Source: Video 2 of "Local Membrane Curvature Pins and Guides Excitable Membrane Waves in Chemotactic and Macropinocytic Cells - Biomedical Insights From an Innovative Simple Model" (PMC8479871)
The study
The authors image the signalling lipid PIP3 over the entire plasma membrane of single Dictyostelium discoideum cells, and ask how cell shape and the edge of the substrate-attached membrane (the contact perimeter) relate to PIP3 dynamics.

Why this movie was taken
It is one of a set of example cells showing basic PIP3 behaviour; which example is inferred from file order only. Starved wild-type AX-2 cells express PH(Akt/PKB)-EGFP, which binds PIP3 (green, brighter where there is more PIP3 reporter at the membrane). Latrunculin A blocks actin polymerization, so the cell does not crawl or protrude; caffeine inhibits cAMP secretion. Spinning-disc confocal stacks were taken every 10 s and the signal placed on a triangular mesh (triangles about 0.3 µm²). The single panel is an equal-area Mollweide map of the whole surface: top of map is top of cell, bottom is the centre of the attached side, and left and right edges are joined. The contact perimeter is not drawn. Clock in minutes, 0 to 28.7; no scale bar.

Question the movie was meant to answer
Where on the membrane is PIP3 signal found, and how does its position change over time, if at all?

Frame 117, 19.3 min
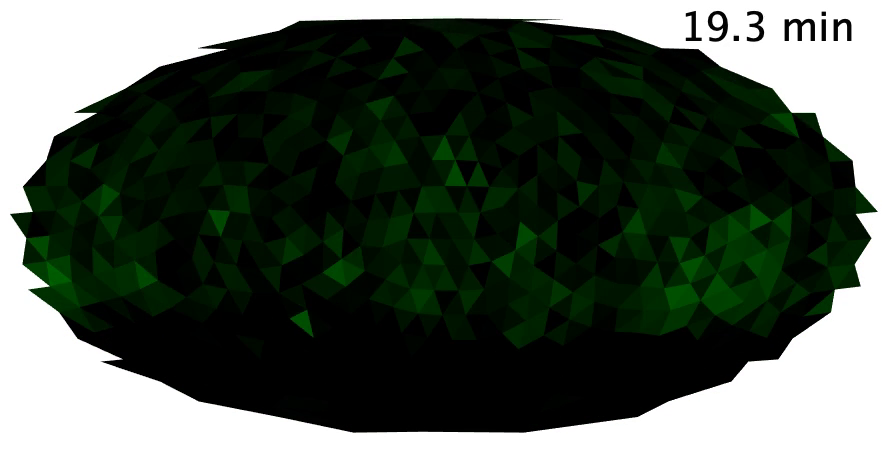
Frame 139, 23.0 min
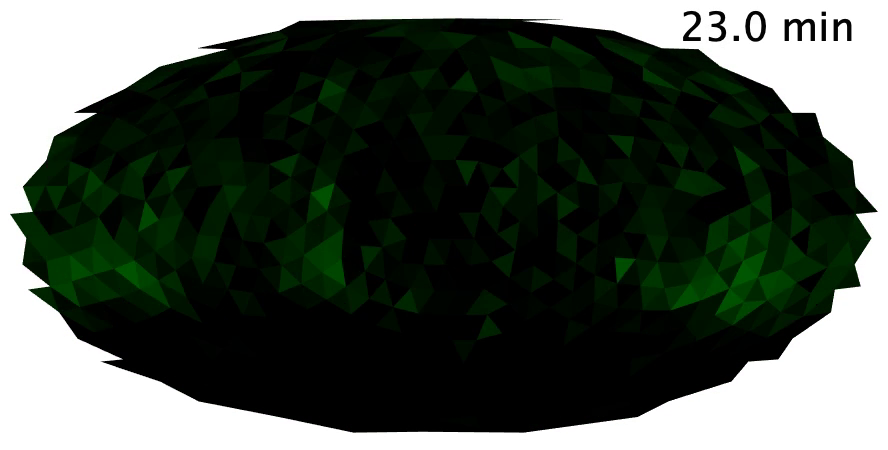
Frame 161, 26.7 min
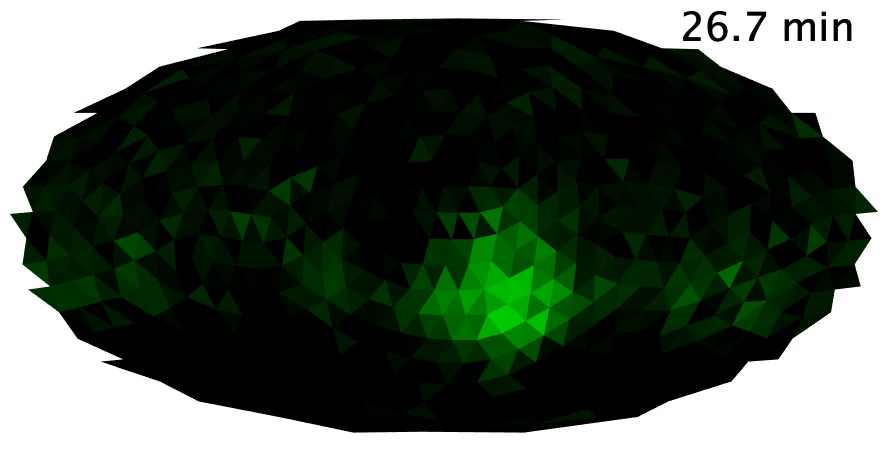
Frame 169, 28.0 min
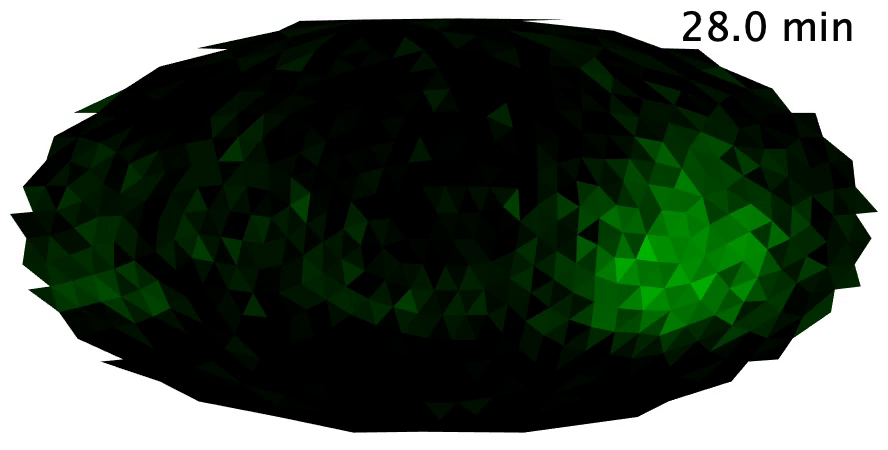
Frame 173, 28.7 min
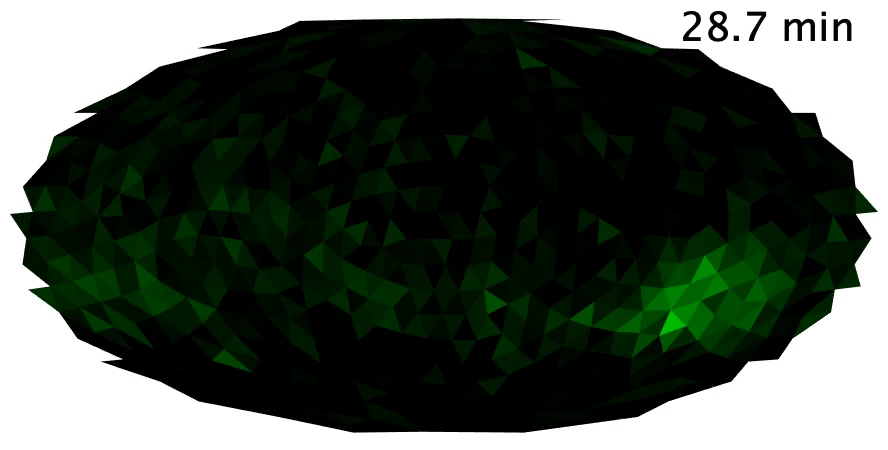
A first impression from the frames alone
A fading PIP3 domain appears to jump about a seventh of the circumference and regain strength. Seen: the domain is compact and intense at 27.0 min, and by 27.8 min a broad strong domain occupies membrane that held only weak reporter while the old site is nearly bare. The full-rate notes record dimming at 27.3-27.5 min, a broad dim stage at 27.7 min and rebrightening 10 s later. A steady wave should not dim before it leaps. Inference: a nearly failed front may have reached more excitable membrane and been re-amplified, or a second site may have ignited under a spreading low-level PIP3 or activator signal. The landing area adjoins the standing weak patch on that flank.

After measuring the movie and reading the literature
A PIP3 patch dims, shifts sideways and recovers
In one of ten signalling-lipid flare-ups seen on one drug-treated amoeba, the patch faded to about half brightness while sliding quickly sideways and then brightened next door, leaving a continuous trail; whether it travelled or set off a second flare-up at its edge cannot be told.

First, the limits. This is one of ten tracked events, on one cell, with one reporter at 10 s intervals. The test that would separate continuous travel from a second ignition, faster imaging with active Ras, cannot be run, and the available model comparison is undecided.

Latrunculin-treated Dictyostelium cells make PIP3 patches by an excitable process: waves on larger cells, brief spots on small ones. The candidate says the last spot of Video 2 fades and jumps to the next flank.

The fade, shift and recovery are real. From 27.0 to 27.8 min the domain's centre moves from 27 to 92 degrees of longitude. Its peak falls from about 120 to 56 grey levels at frame 167 and returns to 97 by frame 170; the summed signal halves and nearly recovers. The rest of the cell keeps its brightness and does not rotate. Eight other events tested alike show no comparable dip, 0.89 or higher against 0.55-0.59 here. One heavily smoothed tracker with a 0.65 cut missed this dip too, so its depth is method-dependent.

The bare jump is not supported. Both edges advance in order, successive domains overlap and places along the path brighten in sequence. The fastest interval is about 30 degrees in 10 s. Two unrelated stationary spots are rejected: the data favour a moving domain by 114 BIC units, while simulated static pairs favour static by 98-170. But a drifting domain plus a second ignition trails a single mover by only 10 units, outside what either simulated truth produces. I therefore claim a linked event, and only lean towards one half-failing domain that regrew. The first reader offered both options; both survive.

Dimming during movement is not strange here. Broad waves fade and regather in Video 1 (frames 90-99, 143-151) and Video 3 (frames 8-17), 2 of 2 movies, though these are different wave types and were picked by eye. Cause is untested: a standing weak patch adjoins the landing site, but excitability was not measured.

The paper calls this class 'transient spot waves' at seemingly random positions, and Figure 2A plots this cell with its last two blobs touching, without comment that I found. All seven figures and the supplement text were checked. Later modelling ties spots and waves to cell size, and Ras work gives an upstream travelling activator. What remains new is one measured intermediate event, of low interest.

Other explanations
1) Drift plus second ignition under the spreading edge (about 42%). For: 60-70 and 70-80 deg brighten twice (frames 165-166, then 170); BIC within 10 of the mover. Against: slightly worse fit.
2) Two unrelated ignitions (about 6%). For: this cell fires separate spots close in time (frames 80-86 and 84-95). Against: static pair rejected by simulation and leaves up to +35 grey levels in frame 166 and +21 in 167 between the sites.
3) Mesh rotation, repeated frames or global dimming (under 2%). Against: checks, with positive control for rotation.
4) Standing weak patch as re-amplifier: untested add-on to either main reading. The patch lies at about 110-150 deg in quiet frames; the domain regrows centred near 97 deg, beside and partly over it. Brightness is not excitability.

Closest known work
Nearest: PMC8479871 (opened), same event plotted in Fig 2A. Same: spot-type PIP3 domains on this cell. Left over: only the measured dim-shift-regain in one event and the rejection of two unrelated static spots.
PMC11079865 (opened, keyword passages): model; smaller cells give transient spots, larger ones rotating waves, speed depends on size and restitution; no half-failed, recovered spot in the passages read.
PMC6432713 (opened, passages): Ras waves lead PIP3 by about 0.9 s; after PI3K inhibition Ras domains fire transiently and do not propagate continuously; different perturbation.
PMC10933043 (opened, passages): review; random spots without caffeine, continuous waves with it in about 80% of cells, domain-generation frequency reflecting excitability.
PMC2928752 and PMC10110617 (abstract openings only): pulsating or shape-altered waves in other systems. Hörning and Shibata 2019, the original description of these cells, did not appear in the searches, so it is unchecked.

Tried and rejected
Rotation, repeated frames, global dimming: rejected. Single mover as clearly superior: withdrawn after a check showed it is undecided against drift plus ignition. Free trackers in Videos 1 and 3 hit step limits and merged waves, so their dip counts are not used; constrained ridge and viewing used instead. Triangle counting was unstable (105-1090), so no speed in micrometres is given. Cannot be run here: faster sampling, Ras or PTEN imaging, a second spot-type cell.

